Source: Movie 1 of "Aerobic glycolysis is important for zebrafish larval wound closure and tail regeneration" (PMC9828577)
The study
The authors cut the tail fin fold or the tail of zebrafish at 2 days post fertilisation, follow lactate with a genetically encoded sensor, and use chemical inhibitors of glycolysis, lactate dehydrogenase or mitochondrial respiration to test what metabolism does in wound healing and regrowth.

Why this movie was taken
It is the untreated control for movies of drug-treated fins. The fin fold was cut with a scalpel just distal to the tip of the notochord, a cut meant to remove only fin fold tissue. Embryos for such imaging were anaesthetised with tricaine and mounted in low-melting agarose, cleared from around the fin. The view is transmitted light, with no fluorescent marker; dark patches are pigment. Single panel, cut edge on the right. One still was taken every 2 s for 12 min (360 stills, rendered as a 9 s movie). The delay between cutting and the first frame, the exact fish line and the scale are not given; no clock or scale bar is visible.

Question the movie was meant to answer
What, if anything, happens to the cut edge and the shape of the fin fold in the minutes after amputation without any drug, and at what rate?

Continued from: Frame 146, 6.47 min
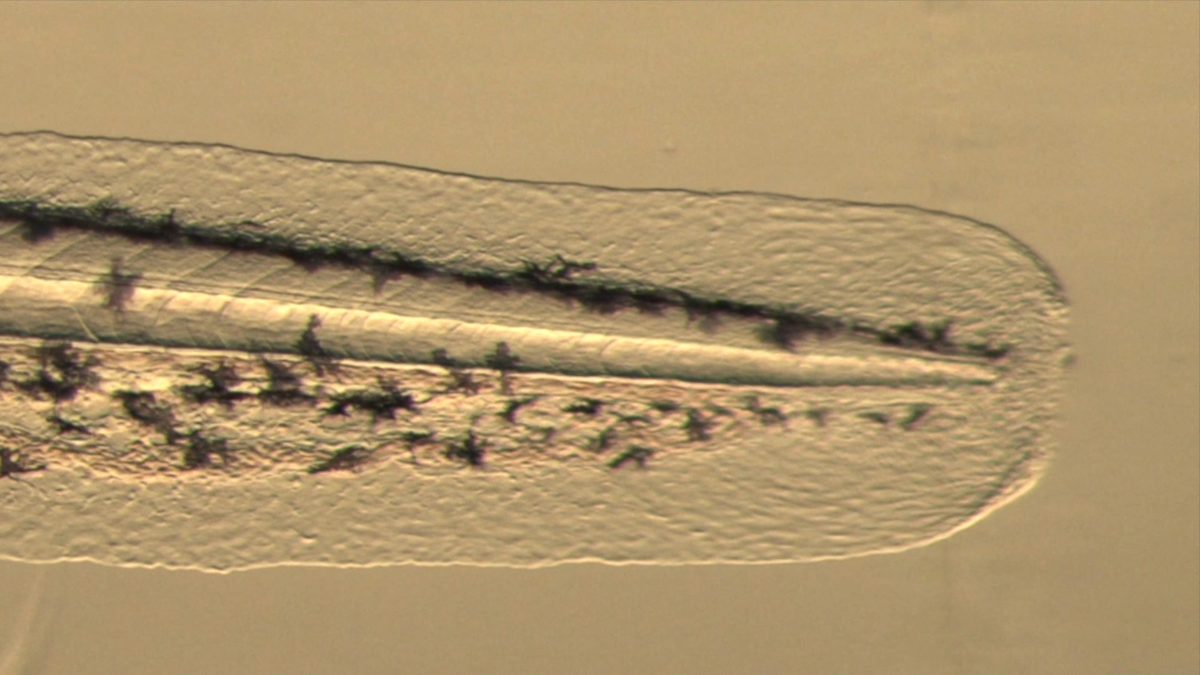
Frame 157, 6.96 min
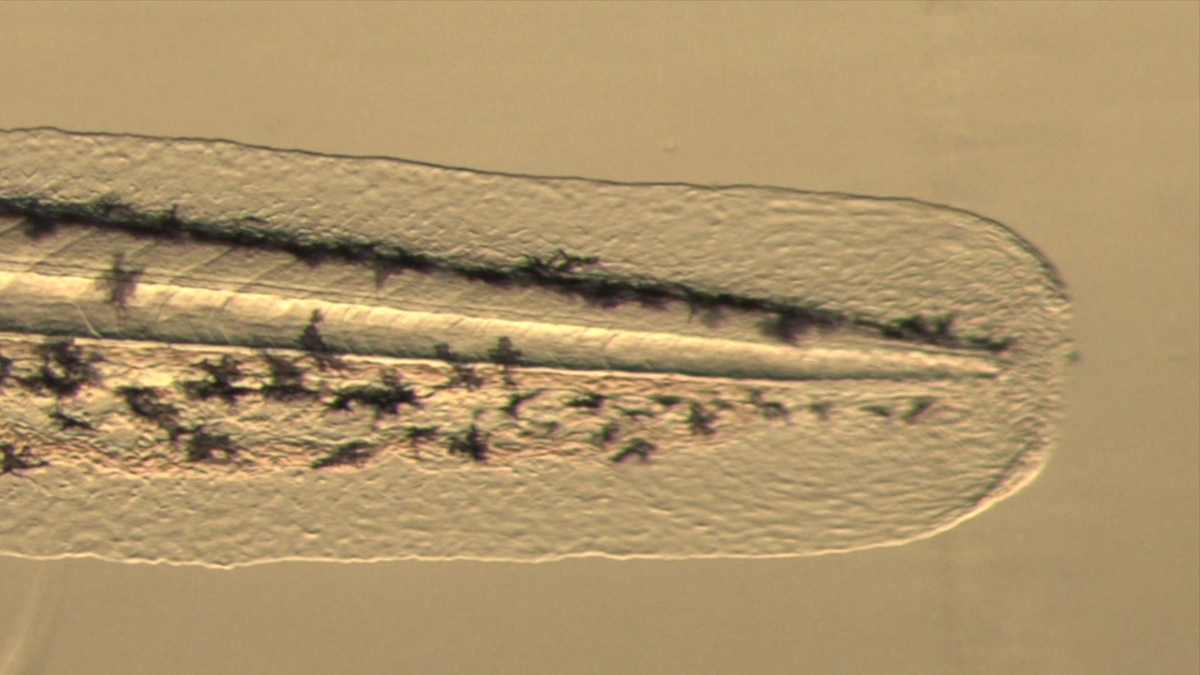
The wounded fold has almost stopped contracting, which continues the slowdown seen earlier. Over half a minute the cut shortens by only about 2 to 3%, close to what can be measured. Relative to the notochord tip, the little that remains comes from both corners, each edging inward by a very small amount. The gap between notochord tip and margin is essentially unchanged, so neither swelling nor cell movement is measurably pushing the edge outward.

The fold keeps its rounded end without springing back. Epidermal tension, presumably from actomyosin, may therefore now be nearly balanced by the compressed fold, or the tissue may already have been remodelled enough to hold its shape; this view cannot separate the two. The band inside the ventral rim persists and is slightly broader, and the dorsal rim also looks thicker, fitting local thickening or curling on both sides of the wound.

Notochord, melanophores and fin margins continue swinging dorsally together, more toward the tip, so most of the visible movement is still the whole tail.

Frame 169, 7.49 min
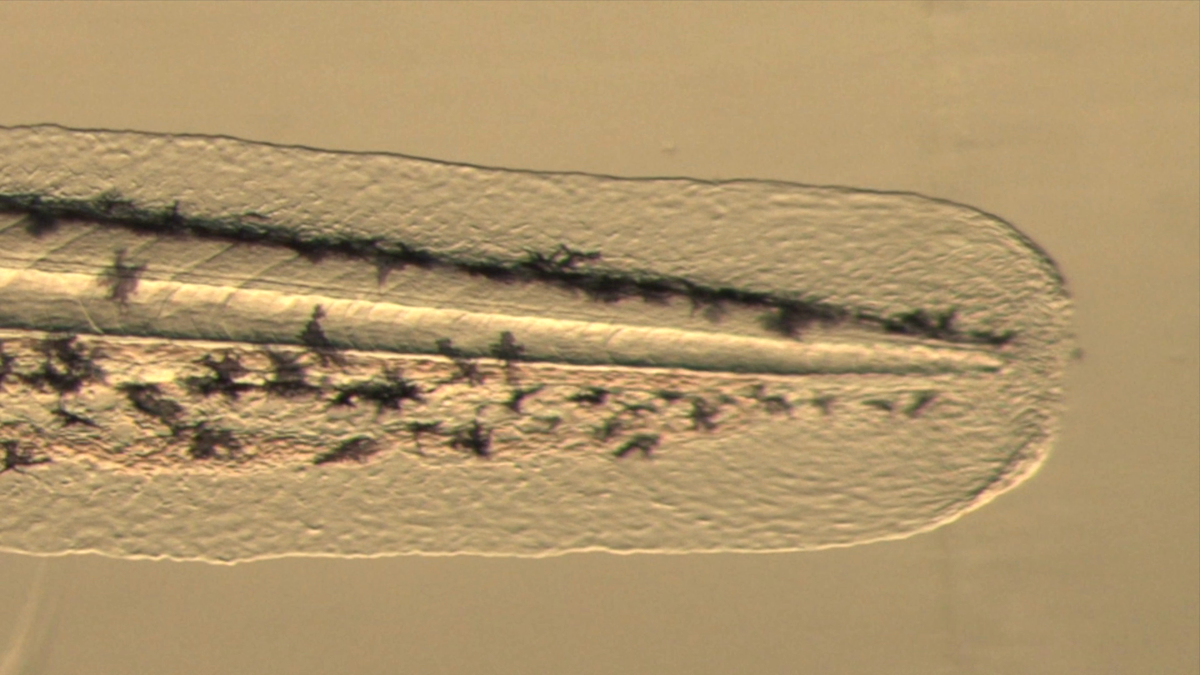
The wounded fold is finishing its contraction. Over this half minute the cut shortens by only another 1 to 2%, and the remaining movement comes mostly from the dorsal corner; the ventral corner now hardly moves relative to the notochord. The rounded end neither springs back nor bulges further, and the gap between notochord tip and margin stays the same within error. The main contraction thus looks like a distinct phase that fades out over a few minutes rather than continuous closure.

Near-standstill does not mean the epidermis has relaxed: actomyosin may still be pulling against the compressed fold, or the tissue may have settled into its new form. Cutting the rim or inhibiting myosin now would separate these. The band inside the ventral rim persists, so any thickening or curling there is holding.

The small pigmented body carried to the wound earlier now stands just beyond the margin but still moves with the tail, as if shed yet loosely attached.

The whole tail continues its smooth dorsal swing, slightly greater toward the tip, and melanophores keep their shapes and spacing.

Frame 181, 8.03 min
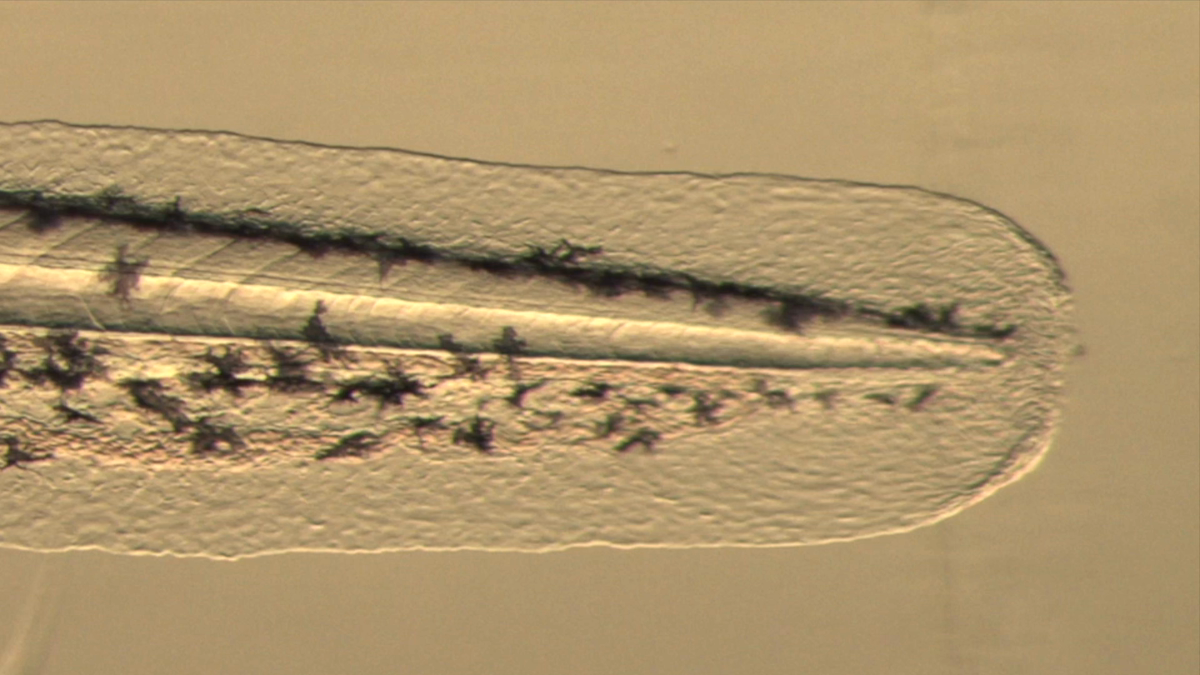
The wounded fold now stays in its contracted form, with no measurable shortening of the cut or change in the gap between notochord tip and margin over half a minute. The rounded corners neither converge further nor spring back, and the band inside the ventral rim persists. This is the first interval without measurable closure, and it strengthens the view that the main contraction is a transient phase, about 95% complete by 6.5 minutes of recording.

The lack of rebound means that something still holds the tissue narrowed: probably residual epidermal actomyosin tension, cell rearrangement that has fixed the new shape, or both. A stable outline does not show that the epidermis has sealed, and slower basal-cell movement could continue beneath it.

The tail keeps swinging smoothly dorsally, more at the tip than further forward, with notochord and melanophores holding their spacing. This is still passive whole-tail movement. The slightly crisper muscle boundaries are probably a focus effect, not muscle shortening.

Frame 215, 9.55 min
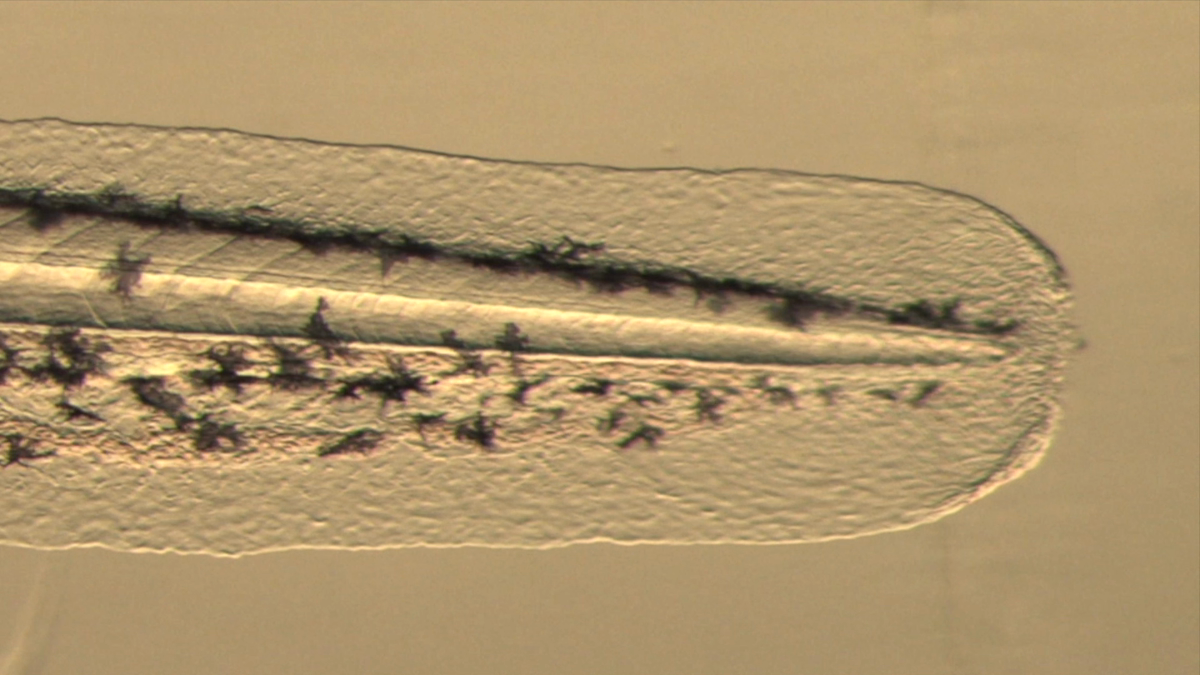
The wounded fold is still holding its contracted shape, without measurable change in its outline over a minute and a half. Relative to the notochord tip, the rounded dorsal and ventral corners neither converge further nor spring back, and the gap to the convex margin stays the same. The band inside the ventral rim also persists, so any thickening or curling there is stable. The standstill has now lasted about two minutes, making a brief pause between pulses unlikely.

Fine wrinkles in the epidermis just inside the rim become somewhat more distinct, although the fold further forward does not sharpen. Cells crowded at the contracted end may be buckling, swelling or rearranging behind the stable outline, but a small return of focus at the tip probably contributes.

Epidermal actomyosin may still be holding the tissue under tension, or cell rearrangement may have fixed the new form. Slow basal-cell migration and barrier repair could continue without altering the outline.

The tail's dorsal swing fades within the first half minute or so and then essentially stops. The fold keeps its form afterwards, confirming that its rounded end does not depend on that movement. Melanophores keep their branched shapes and spacing.

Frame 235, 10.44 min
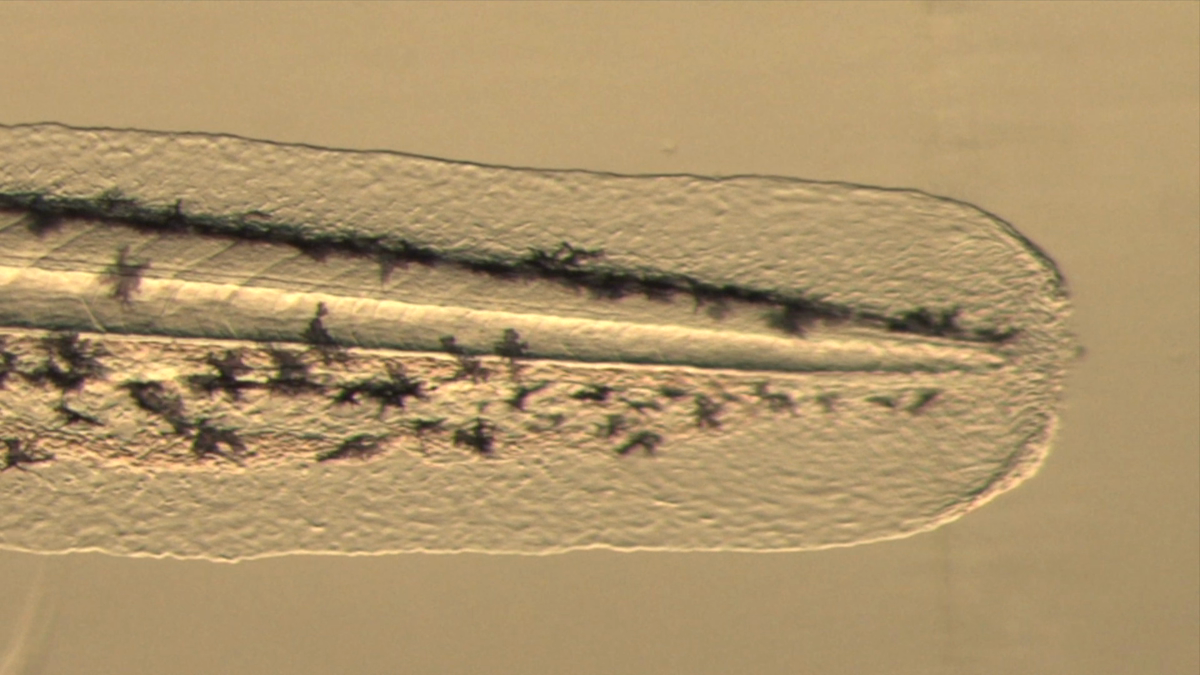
The wounded fold keeps its contracted, rounded end for another 50 seconds, so the plateau now approaches three minutes. The cut neither shortens nor re-widens beyond measurement error, and the gap between notochord tip and convex margin is unchanged. Retained epidermal actomyosin tension, cell rearrangement that has set the shape, or both probably still hold the tissue, but this view cannot separate them. The ventral rim band persists.

The tail as a whole now reverses and drifts ventrally, slowly at first and more clearly in the second half of the interval, with the notochord tip moving about twice as far as the region further forward. Notochord and melanophores keep their spacing, so this is again passive bending or settling, not wound closure. The rounded corners follow the notochord tip to within about 1% of the cut's starting height, so the contracted end is carried along nearly as a rigid piece.

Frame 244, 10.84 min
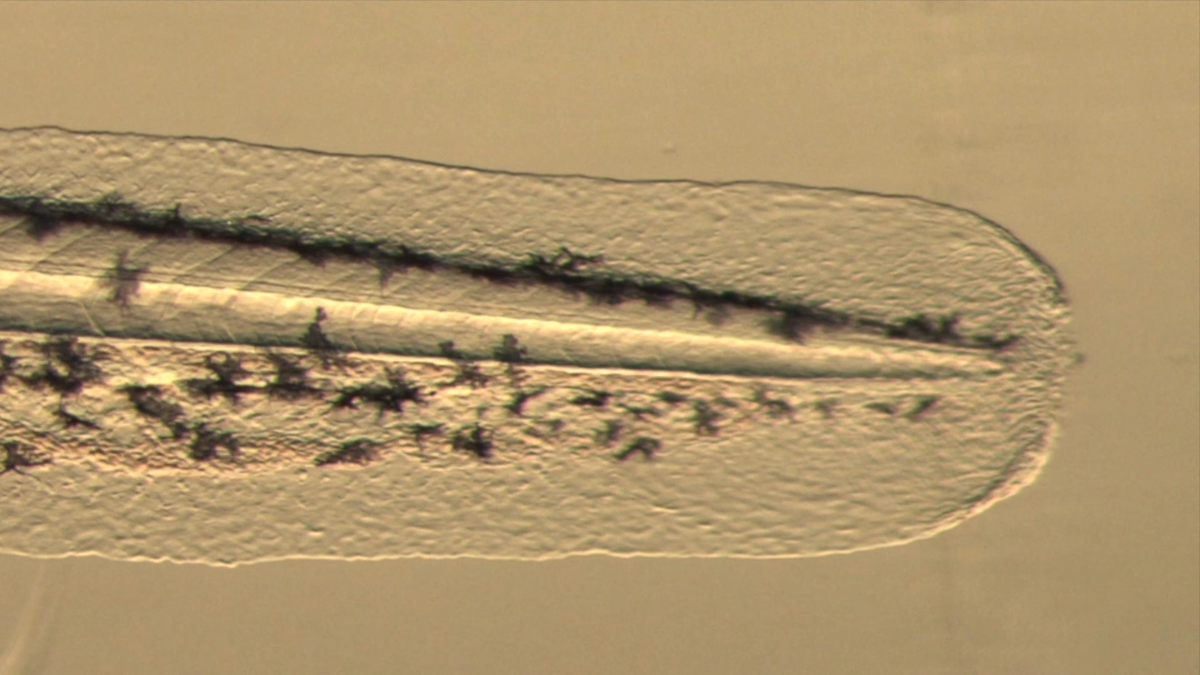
The wounded fold still holds its contracted, rounded end, and over these 24 seconds nothing in its shape changes beyond measurement error. The plateau has therefore now lasted a little over three minutes.

The tail continues its slow ventral drift, with notochord, melanophores and both fin margins moving together and keeping their spacing, so this is still passive settling or bending in the mount. The contracted end rides along without deforming: whatever holds it, whether lasting actomyosin tension or cells already rearranged, resists this gentle movement. The ventral rim band is also unchanged, so any thickening or curling there remains stable.

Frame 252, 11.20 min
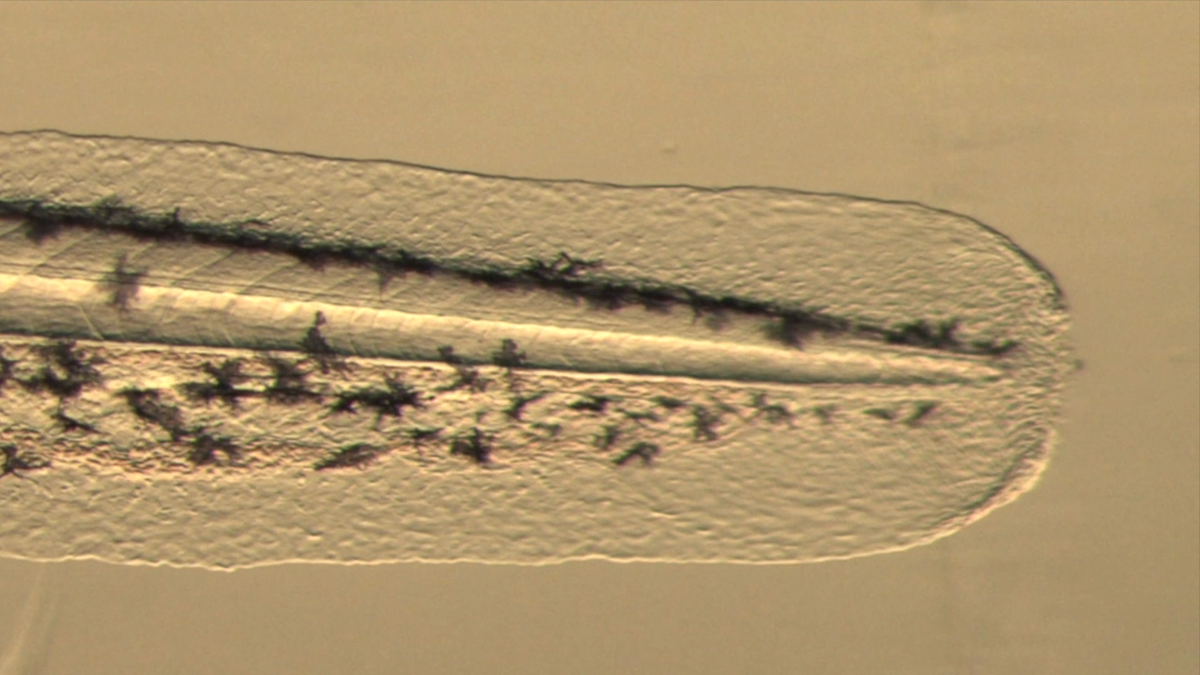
The wounded fold keeps its contracted, rounded end for another 22 seconds. The cut neither shortens nor re-widens measurably, and the gap between notochord tip and convex margin is unchanged, so the plateau now exceeds three and a half minutes. This supports a single contraction that ran its course and left a stable shape. Lasting epidermal actomyosin tension or rearranged cells could both maintain it, and neither is visible here.

The tail continues its slow ventral drift, by nearly twice as much near the tip as further forward. Notochord, melanophores and both fin margins keep their spacing, which again fits passive settling or bending. Both sides of the rim follow the notochord tip within measurement error, so the moving tail shows no renewed pull from the wound. The ventral rim band persists, so any thickening or curling there has not resolved.

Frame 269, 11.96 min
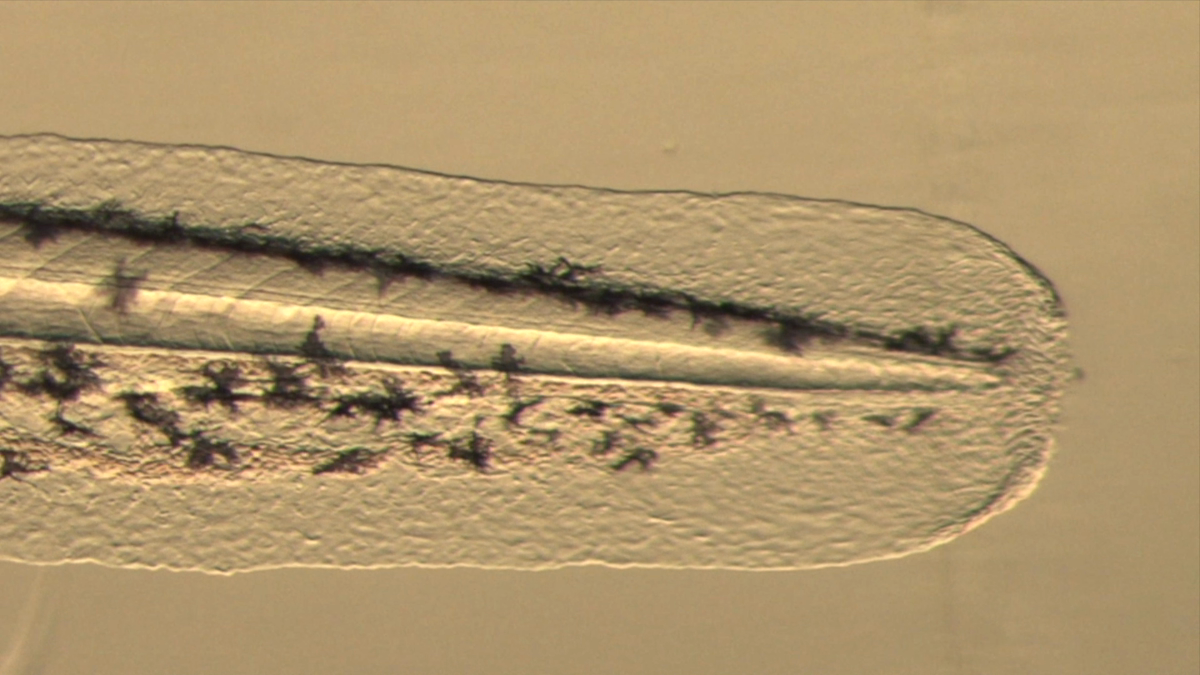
The wounded fold ends the recording in its contracted, rounded form, having neither closed further nor rebounded over these last 45 seconds. Both blunted corners and the notochord tip drift ventrally by similar amounts, the gap from tip to convex margin is unchanged, and the ventral rim band persists. The whole tail still swings slightly, more toward its tip, with melanophores holding their spacing, as expected from passive settling.

Without drug, then, the cut edge lost roughly half its dorsoventral height. Slow narrowing was measurable within the first minute, peaked near 13% of the starting height per minute between about 3.3 and 4.8 minutes, then slowed to a plateau of about four and a half minutes. Contraction itself therefore lasted about seven minutes. Wrinkles at the contracted end stayed distinct, so cells there may still be crowded.

A burst of epidermal actomyosin contraction is the likely cause, with residual tension or rearranged cells maintaining the result. In other fin folds cut this way, an actomyosin cable forms within minutes, sealing takes about an hour, and the tissue relaxes only afterwards (PMC3527495). This view cannot show whether the epidermis has sealed, and regrowth would not be expected this soon.

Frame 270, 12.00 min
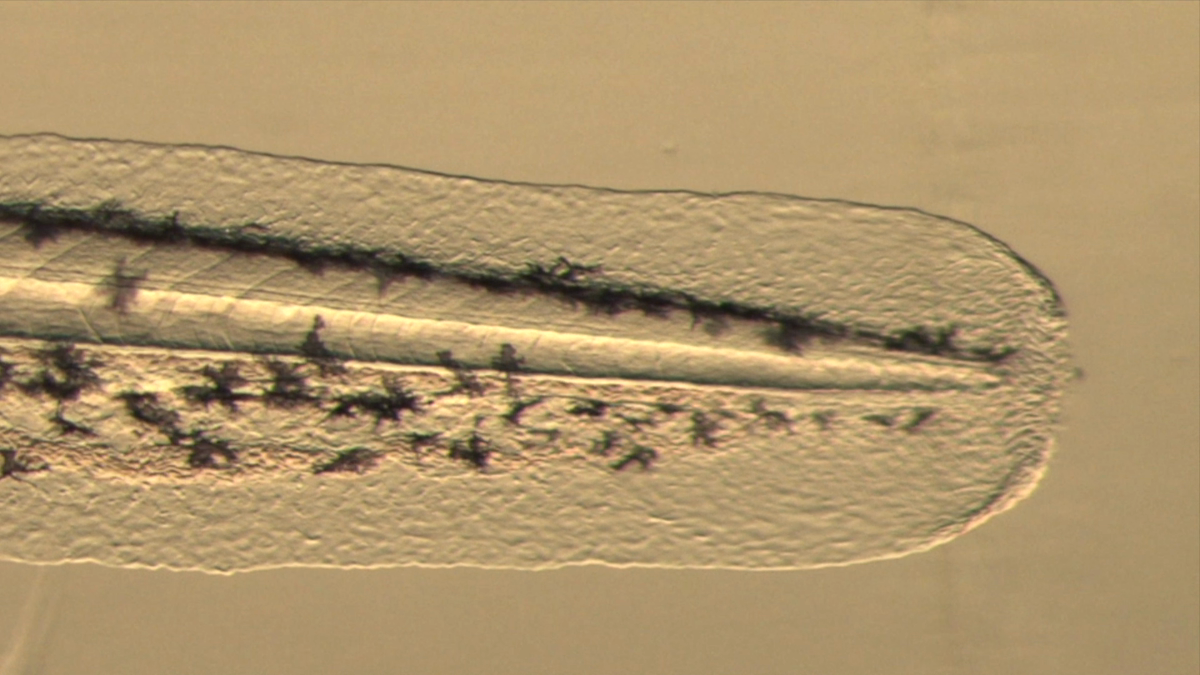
The wounded fold does not visibly change in these last two seconds: its rounded end, the gap between notochord tip and convex margin, the ventral rim band and the melanophores all stay as they were. So short an interval tests little beyond showing that the tissue makes no sudden twitch or recoil as the recording ends in its plateau.

The untreated fin therefore offers three separate features to compare with inhibitor-treated fins: the slow start before fast narrowing, the peak rate of contraction and the shape finally held. If the likely epidermal actomyosin motor depends on a particular ATP supply, blocking that pathway could slow or weaken contraction, whereas a failure to hold the shape would point more to maintained tension or cell rearrangement. This control alone cannot say which metabolic pathway matters, and the unknown delay after cutting leaves the length of the slow start uncertain.

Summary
The two-day zebrafish fin fold is two epidermal sheets around a thin, collagen-stiffened core, and the cut left it with sharp corners and a nearly straight margin. In the first minute the wound narrowed by only about 2% while the whole tail swung ventrally; by 1.78 min it had lost about 5%. Both corners then drew inward and rounded, fastest from about 3.3 to 4.8 min, while narrowing faded within about a cut-height forward. The outer fold slid distally, the middle of the edge bulged, and the gap between notochord tip and margin grew. Contraction slowed progressively after about 4.8 min and was over by about 7.5 min, with the wound at roughly half its starting height. The rounded end then held to 12 min without rebound, even as the tail swung dorsally and back. Tension from actomyosin in the wounded epidermis probably drove the closure: similar cuts form an actomyosin cable within minutes (PMC3527495). Lasting tension or rearranged cells could hold it. Neither the motor nor sealing was visible.

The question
The movie answers clearly that an untreated cut edge contracts within minutes: compare 0.00, 1.78, 4.82 and 7.49 min, then 10.44 and 12.00 min for the plateau. Wound height fell by about half, mostly between 1.8 and 6 min, averaging near 10% of starting height per minute and peaking near 13%. The fold changed from square-ended to rounded and bulged slightly. The rate is answered only partly: the corners become hard to define as they blunt, curling or tilt out of the plane could exaggerate shortening, there is no scale, the delay after cutting is unknown, and this is one fish. The study's vehicle-treated fin also narrows, by about 40%, and then levels off.

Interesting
First, contraction started slowly, sped up, then faded. Elastic recoil should be fastest at first, so this suggests a motor being recruited or coordinated. I am moderately confident, though the recoil may precede recording. Live myosin and calcium reporters, filmed from the moment of cutting, plus myosin inhibition, would test it.

Second, the contracted end never sprang back. Either tension persists or the new shape has set; I am confident of the hold, not its cause. In other fin folds the tissue relaxes one to three hours after the cut, once closed (PMC3527495), which favours lasting tension. Laser-cutting the rim at successive times and measuring recoil would separate them.

Third, the epidermis near the cut changed texture: oblique ridges at 1.78 min gave way to fine wrinkles that grew more distinct through the plateau, while the fold further forward did not sharpen. Both rims thickened toward the end of contraction. Crowded cells may buckle, swell or rearrange behind a stable outline. Confidence is low because focus at the tip also changed. Membrane-labelled confocal stacks, with isotonic bathing medium to test swelling, would show this.

